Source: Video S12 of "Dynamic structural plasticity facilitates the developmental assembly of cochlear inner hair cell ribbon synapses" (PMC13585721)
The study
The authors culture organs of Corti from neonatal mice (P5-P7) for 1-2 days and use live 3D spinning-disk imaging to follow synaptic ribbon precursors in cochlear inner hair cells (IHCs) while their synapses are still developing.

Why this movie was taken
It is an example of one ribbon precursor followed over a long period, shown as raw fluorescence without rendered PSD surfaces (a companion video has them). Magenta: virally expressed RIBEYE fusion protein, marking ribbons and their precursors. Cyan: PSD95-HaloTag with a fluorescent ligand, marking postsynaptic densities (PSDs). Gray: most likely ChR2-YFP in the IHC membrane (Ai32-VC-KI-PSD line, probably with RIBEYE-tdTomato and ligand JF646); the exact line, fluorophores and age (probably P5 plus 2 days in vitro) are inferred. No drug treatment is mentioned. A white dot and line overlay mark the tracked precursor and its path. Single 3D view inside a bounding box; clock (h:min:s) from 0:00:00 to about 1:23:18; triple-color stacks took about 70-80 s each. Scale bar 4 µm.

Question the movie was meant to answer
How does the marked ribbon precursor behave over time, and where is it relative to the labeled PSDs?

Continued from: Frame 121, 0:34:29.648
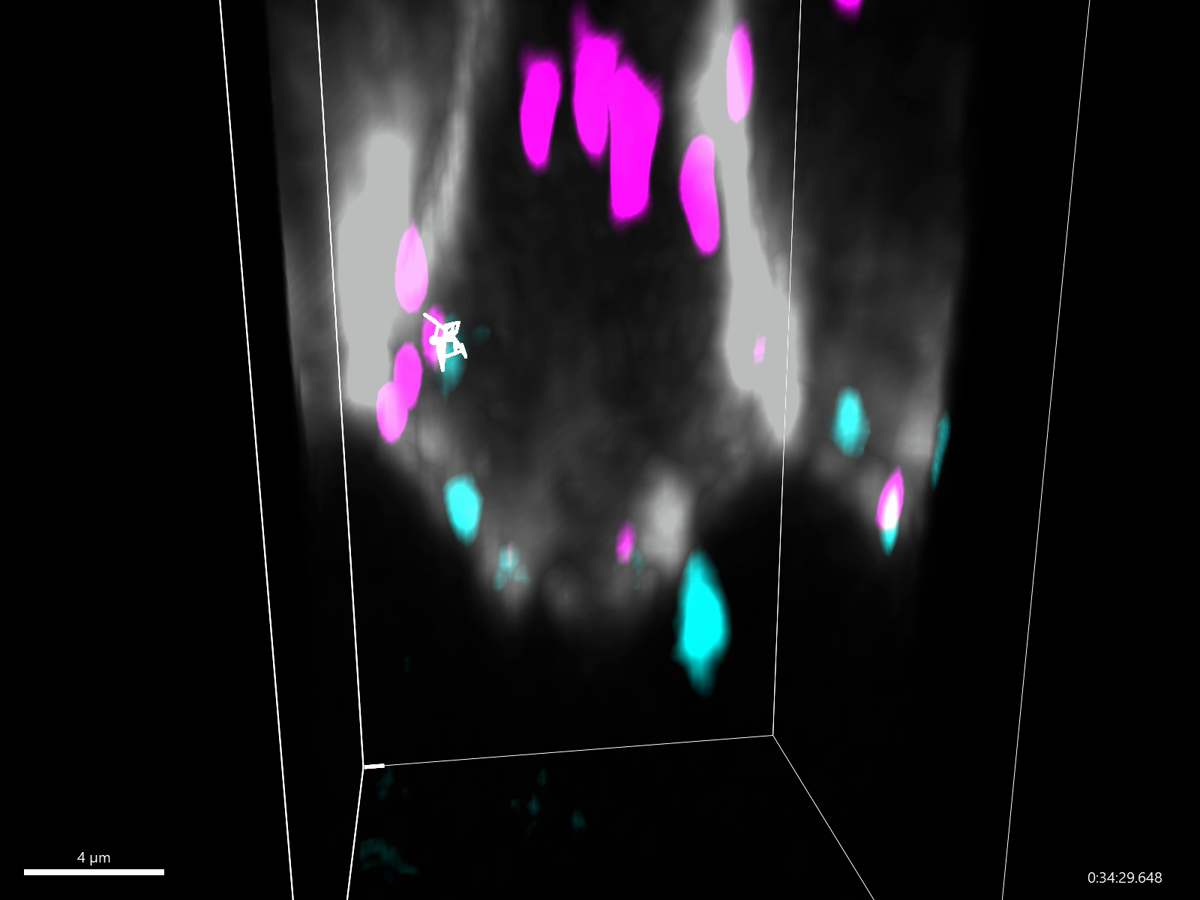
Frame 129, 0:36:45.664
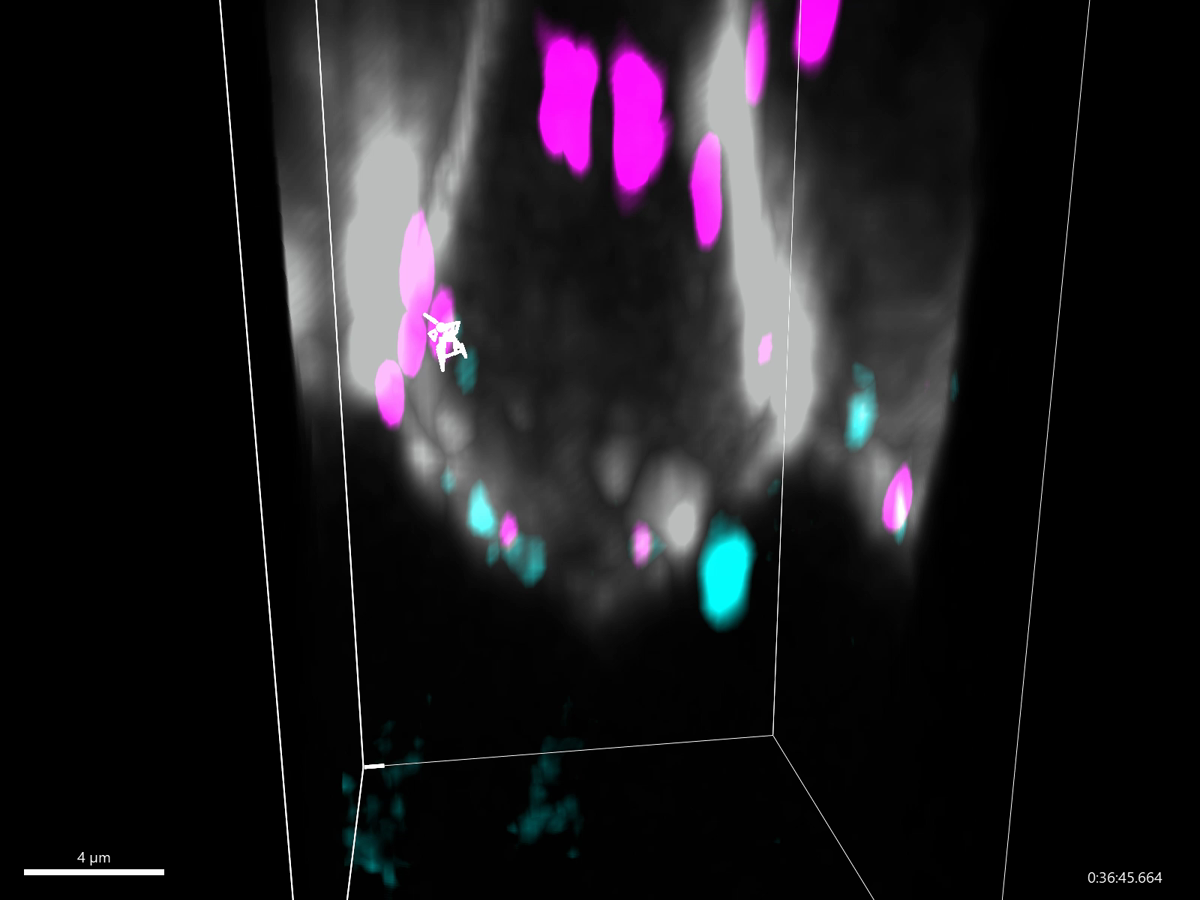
The marked precursor stays caged at the lateral flank, rising about 0.5 µm, while the PSD95 patch at its inner, basal edge moves slightly away and dims, so their earlier overlap loosens to a narrow gap. They stay neighbours without moving as a unit, again favouring a loose tether or shared confinement over a fixed anchor.

Its neighbours exchange partners once more. The middle lateral body climbs about 1 µm, leaving the lower body and meeting the upper one, which touches the precursor only in passing. Near the cell's centre, three RIBEYE bodies become two masses, the inner-facing pair first overlapping and one mass later showing two lobes. Reversible clustering seems likelier than fusion or splitting, though depth overlap remains possible.

At the base, a speck brightens between two PSD95 patches rather than sitting on one, leaving its partner undecided. The neighbouring cell's pairing persists. Rounded membrane profiles become clearer there, perhaps infoldings around nerve endings or vacuoles.

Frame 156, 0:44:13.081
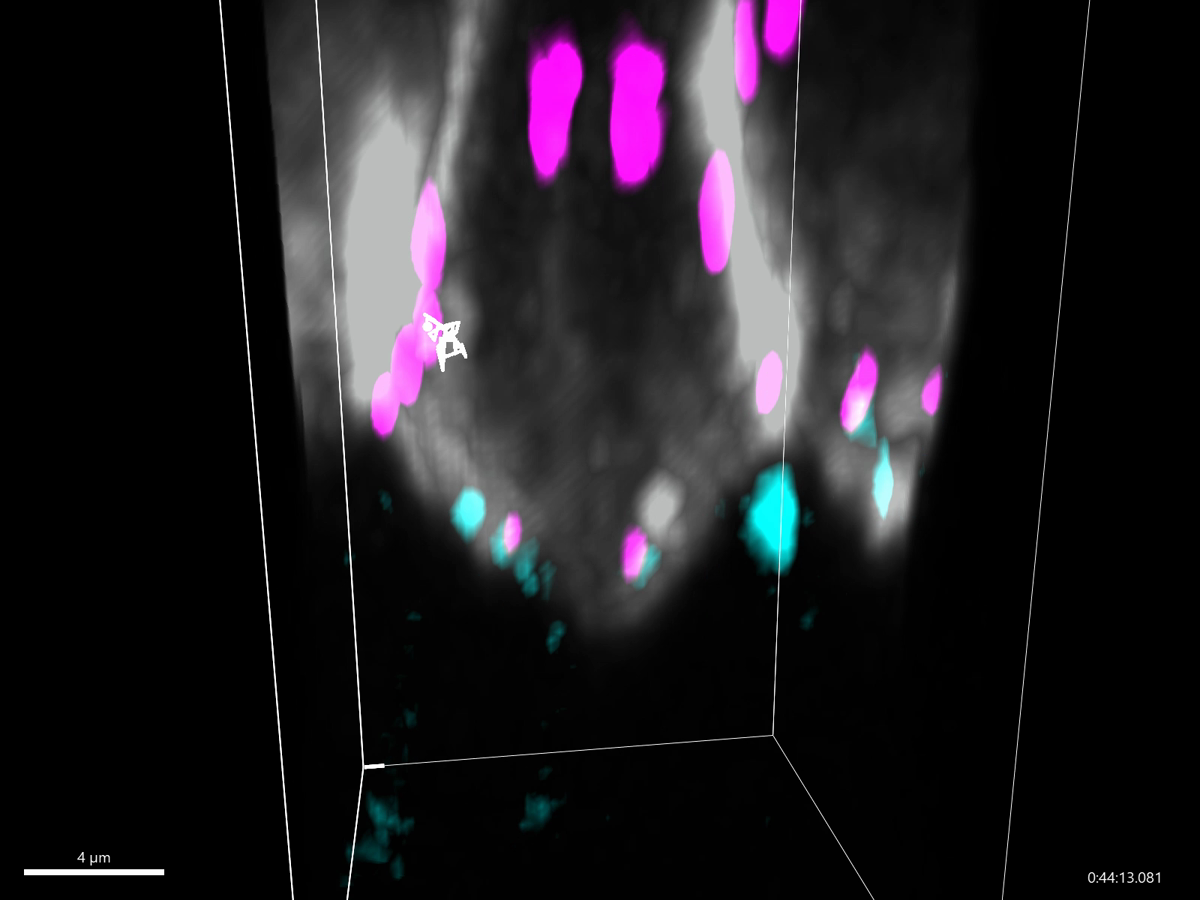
The marked precursor stays caged at the lateral flank while its postsynaptic partner proves changeable. The precursor ends less than half a micrometre lateral of its start. PSD95 beside it fades, returns briefly on the lateral side, and is absent at the end. Shared confinement now looks likelier than a settled synaptic pair.

The two bodies below it become indistinguishable for over a minute, then show two outlines again, so even apparently complete merging can be overlap in depth or reversible contact. The central RIBEYE masses likewise alternate between two and three.

The neighbouring cell's pairing, which I called persistent, does not hold. A RIBEYE body leaves the lower PSD95 patch and ends about 3 µm higher, bordering another. If this is one body, it has exchanged partners, perhaps by microtubule transport. At the base, one speck nearly disappears, then returns brighter beside PSD95, a possible renewed pairing. The brightest PSD95 density, still without RIBEYE, shifts about 2 µm toward the neighbouring cell, so postsynaptic sites probably move too.

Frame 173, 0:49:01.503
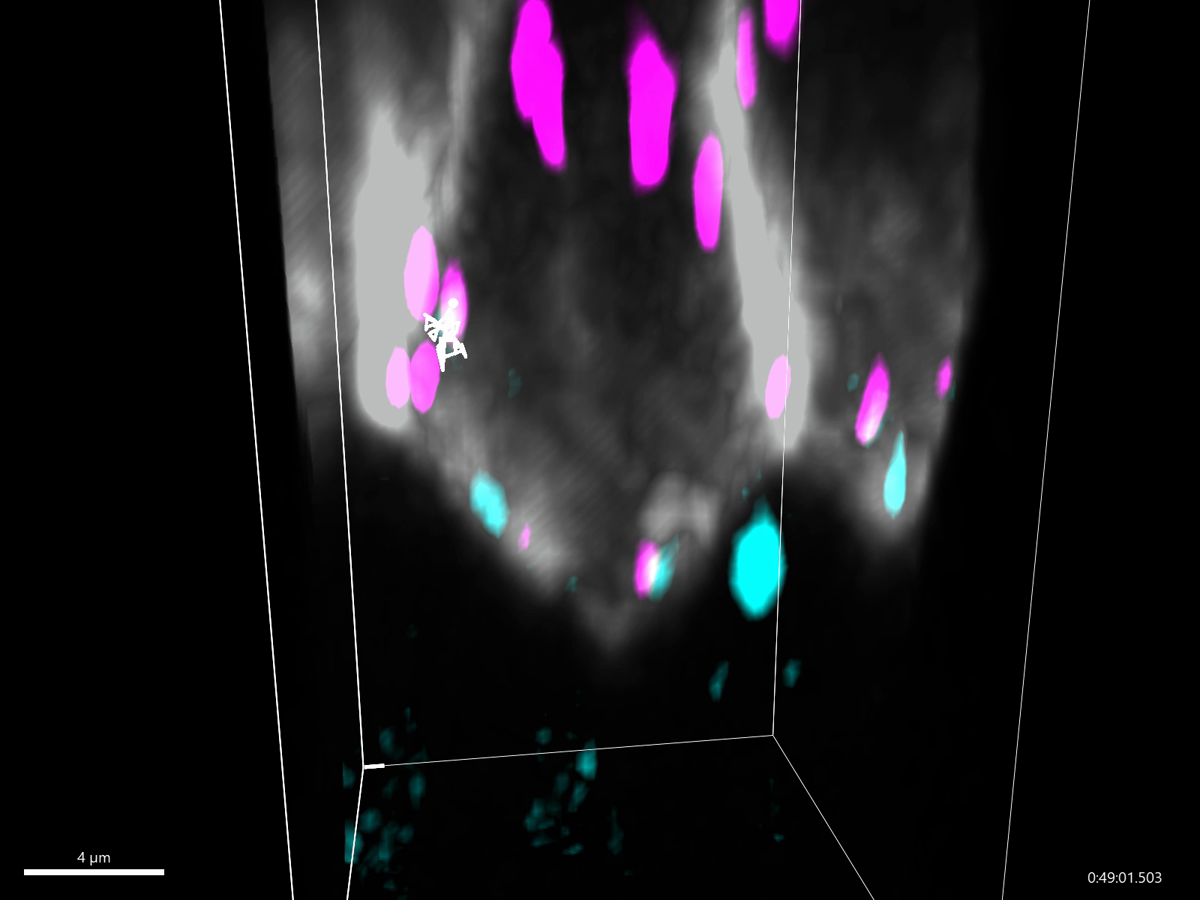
The marked precursor breaks from its quiet spell with a move of about 0.9 µm inward and upward, made in two successive steps over the last two minutes or so. The RIBEYE body above descends about 1 µm over the interval, so the two end side by side; opposite movements argue against simple tissue drift and suggest brief transport or release from a loose tether. PSD95 flares beneath the precursor early on, then leaves only a fading speck about 1 µm inward and at most a trace overlapping it at the end, so contact is again transient.

The two bodies below overlap, then emerge side by side, again without lasting fusion. Centrally, a third mass reappears, separates from its neighbour and rejoins it as a second lobe, consistent with reversible clustering.

At the base, one speck shrinks as its PSD95 disappears, whereas the other stays with its density despite changing sides, making it the stronger candidate for a nascent synapse. The neighbouring cell's RIBEYE body briefly overlaps PSD95 strongly before that signal wanes.

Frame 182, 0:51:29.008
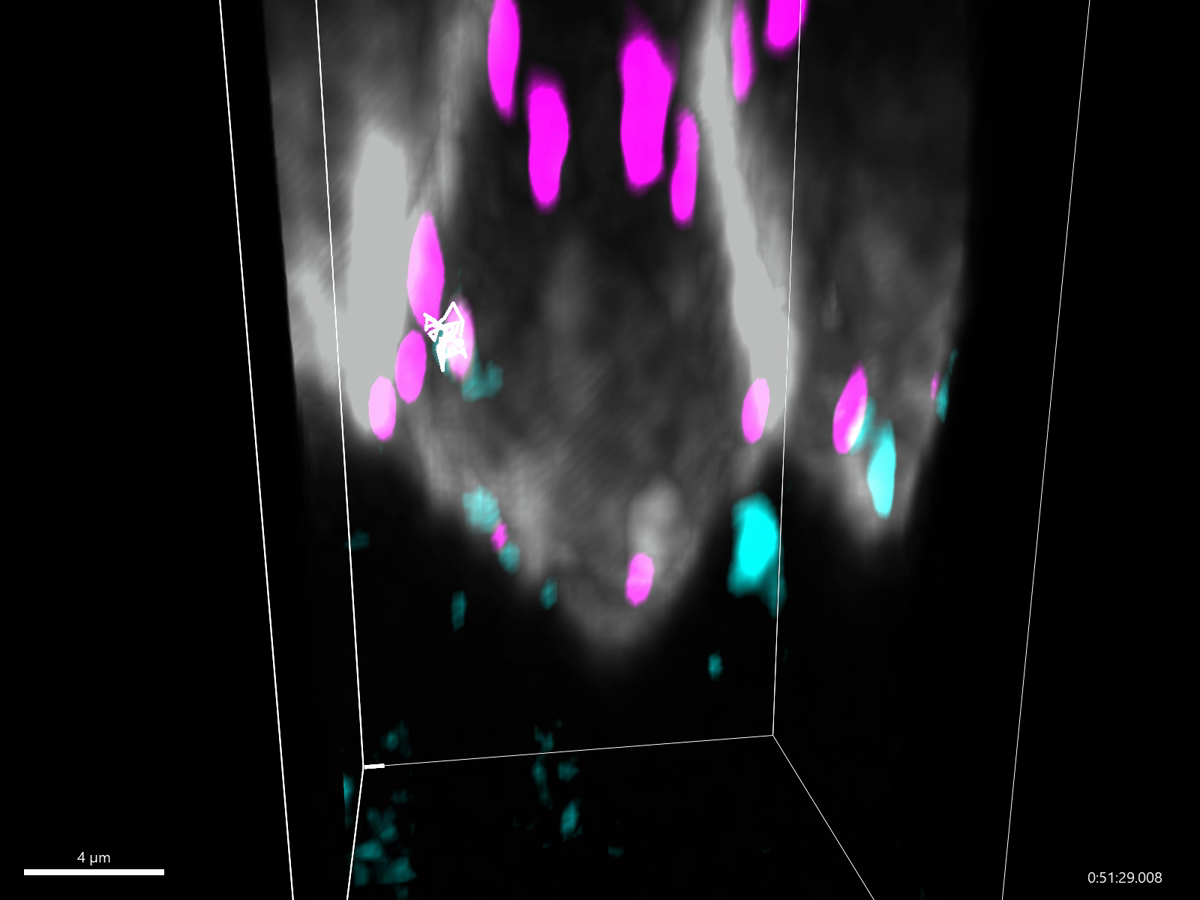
The marked precursor undoes its last step, sinking about 1 µm basally in two similar moves and slipping slightly inward, so it remains caged at the lateral flank. The RIBEYE body above stays nearly level and the basal PSD95 patch barely shifts, so drift alone is unlikely; a loose tether with brief pulls still fits. The PSD95 speck on its inner side strengthens, then moves nearly 1 µm toward it and borders its lower end, restoring proximity without proving attachment.

The two bodies below come apart: the inner one rises to meet the upper body while its partner drops about 0.8 µm. Centrally, the two-lobed mass separates into distinct bodies, while another leaves the opposite wall and reaches the large mass. Partner exchange again looks likelier than fusion.

At the base, PSD95 beside the speck I called the stronger candidate persists, then disappears, weakening that pairing. The other speck reappears brighter and ends between two PSD95 patches, so its partner remains undecided.

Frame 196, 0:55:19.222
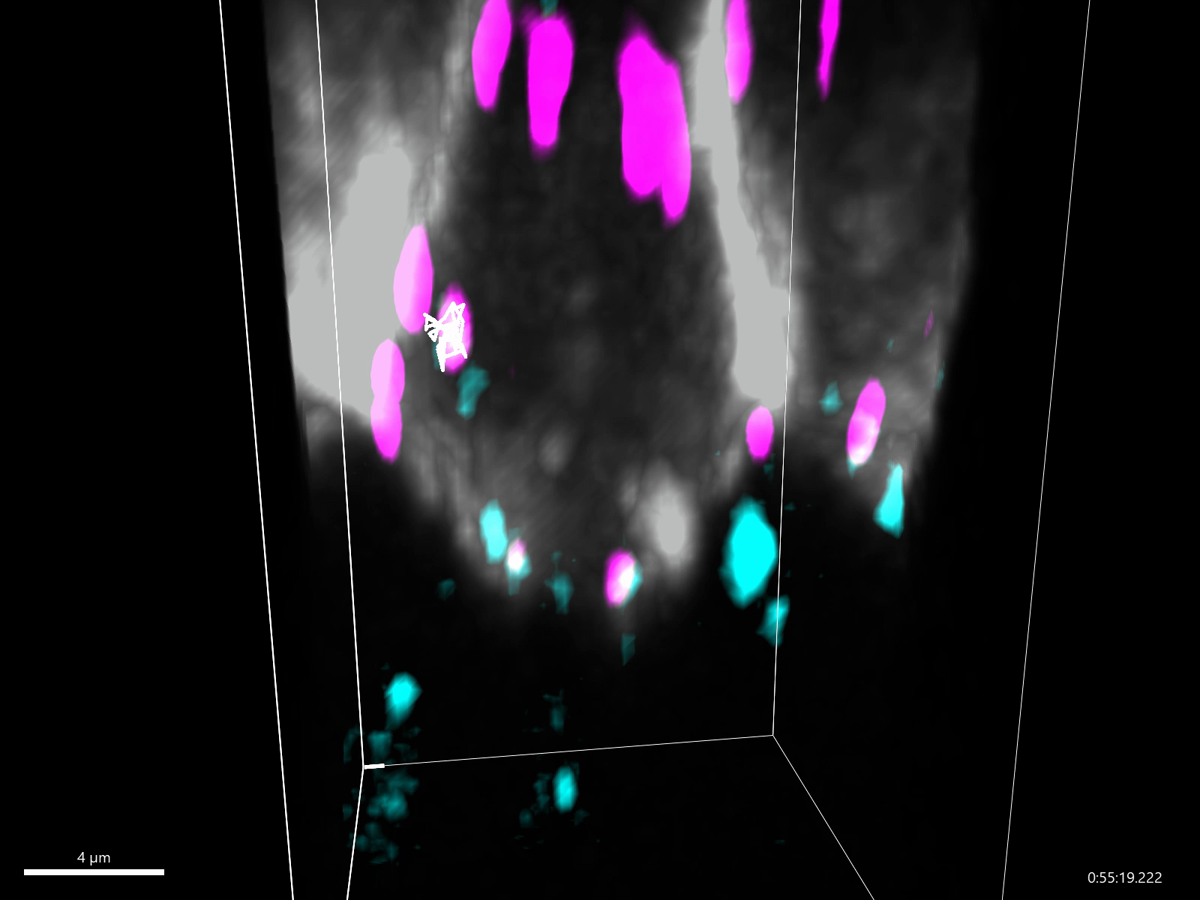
The marked precursor makes another short, reversible move within its cage at the lateral flank. It rises about 0.8 µm in the first half of the interval, pauses, then drops most of the way back by the end. The RIBEYE body above rises and falls too, but less on the way up, so local tissue movement probably contributes alongside brief pulls on a loose tether. PSD95 first lies just beneath the precursor, fades almost completely while the precursor is high, and returns slightly below it, again neighbouring it without a settled pairing.

The two bodies below regroup end to end with a notch between them, and the large central mass regains its second lobe. Both arrangements have come apart before, so reversible clustering remains likelier than fusion.

At the base, the speck I had weakened as a candidate regains PSD95 and stays partly overlapping it, reviving that pairing. The undecided speck overlaps PSD95, loses it, then overlaps it again, suggesting intermittent capture, though weak PSD95 signal flickers.

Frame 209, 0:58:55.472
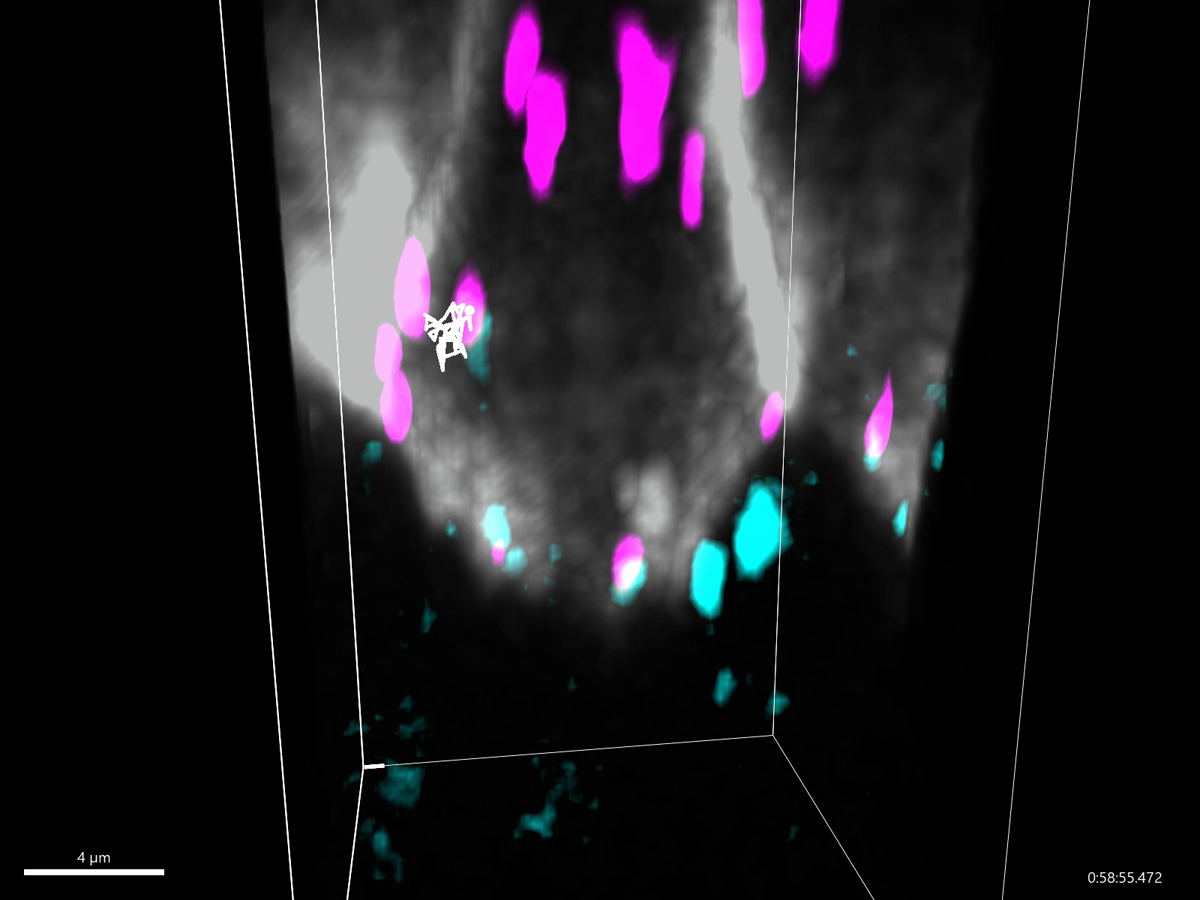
The marked precursor makes one quick step, about 0.6 µm inward and upward early in the interval, then dips slightly and recovers, with little further net change. The RIBEYE body lateral to it barely changes height, so a brief pull on a loose tether fits better than drift. PSD95 beneath the precursor disappears after the step and returns at the end, overlapping its inner, lower edge: renewed proximity, not proven attachment.

The large central mass sheds its second lobe, which ends fully separate nearer the opposite wall, while two bodies higher up come into contact. Reversible clustering again explains this better than fusion.

At the base, the smaller speck leaves its PSD95 patch and ends against the larger neighbouring one, possibly switching partners. The other loses PSD95, then regains strong overlap, supporting intermittent association. A bright PSD95 density appears beside it between two consecutive stacks, just over a minute apart, then shifts away basally; such sudden appearance suggests a bouton moving into view rather than new assembly.

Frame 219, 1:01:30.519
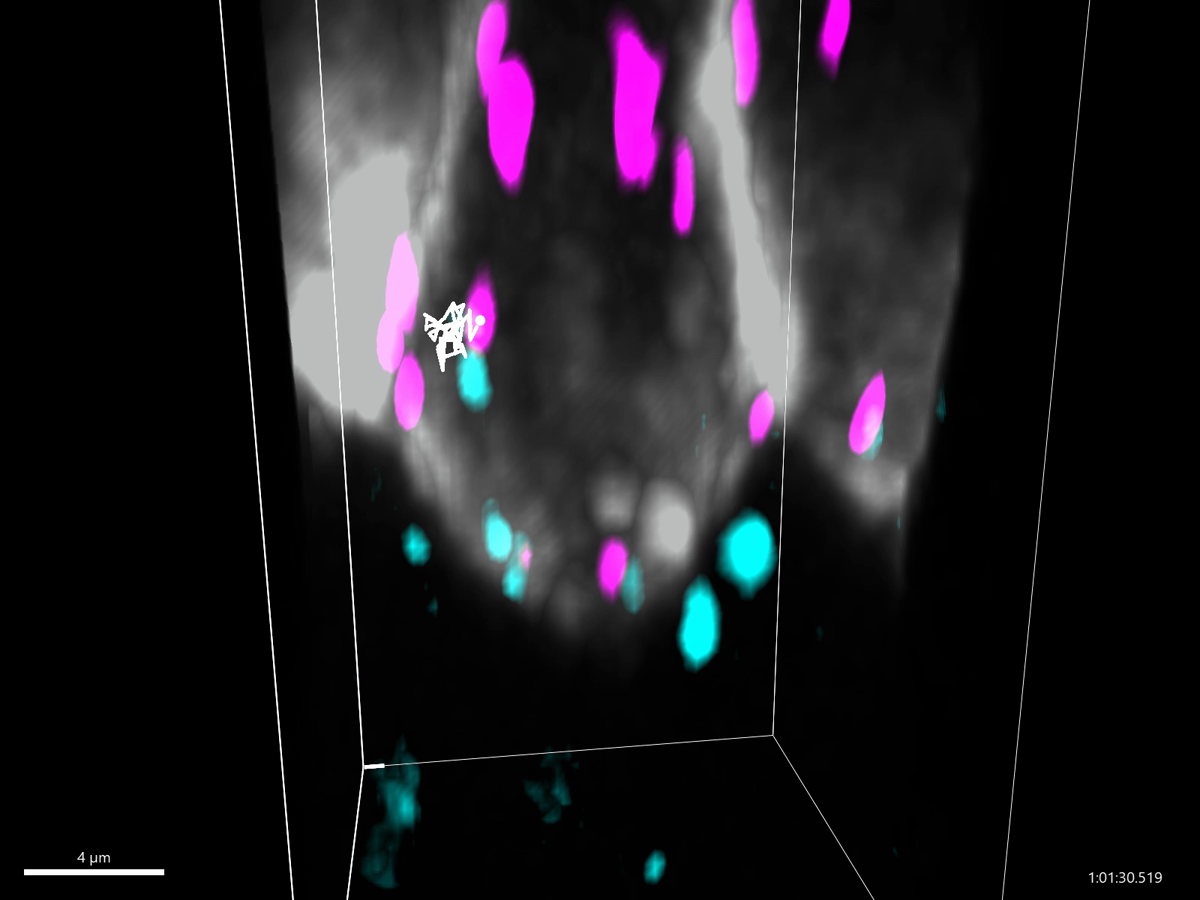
The marked precursor again makes a step and largely undoes it within its cage at the lateral flank. It drops almost 0.9 µm in one stack, then in the next rises about 0.6 µm while slipping 0.3 µm inward. At the low point its basal end overlaps PSD95 strongly, while a second PSD95 patch appears just above it and is gone by the end. The lower patch finishes brighter, bordering the precursor from below. The precursor may therefore have more than one postsynaptic contact within reach, with no settled partner; the upper patch's brevity suggests bouton movement or signal flicker rather than assembly.

The upper lateral body meets the lower one, then ends joined to the middle one, another partner exchange without merging.

At the base, the larger speck loses its strong PSD95 overlap, and the smaller ends between two patches, so both pairings weaken. Rounded membrane profiles there become larger and clearer, possibly infoldings around nerve endings or swelling vacuoles.

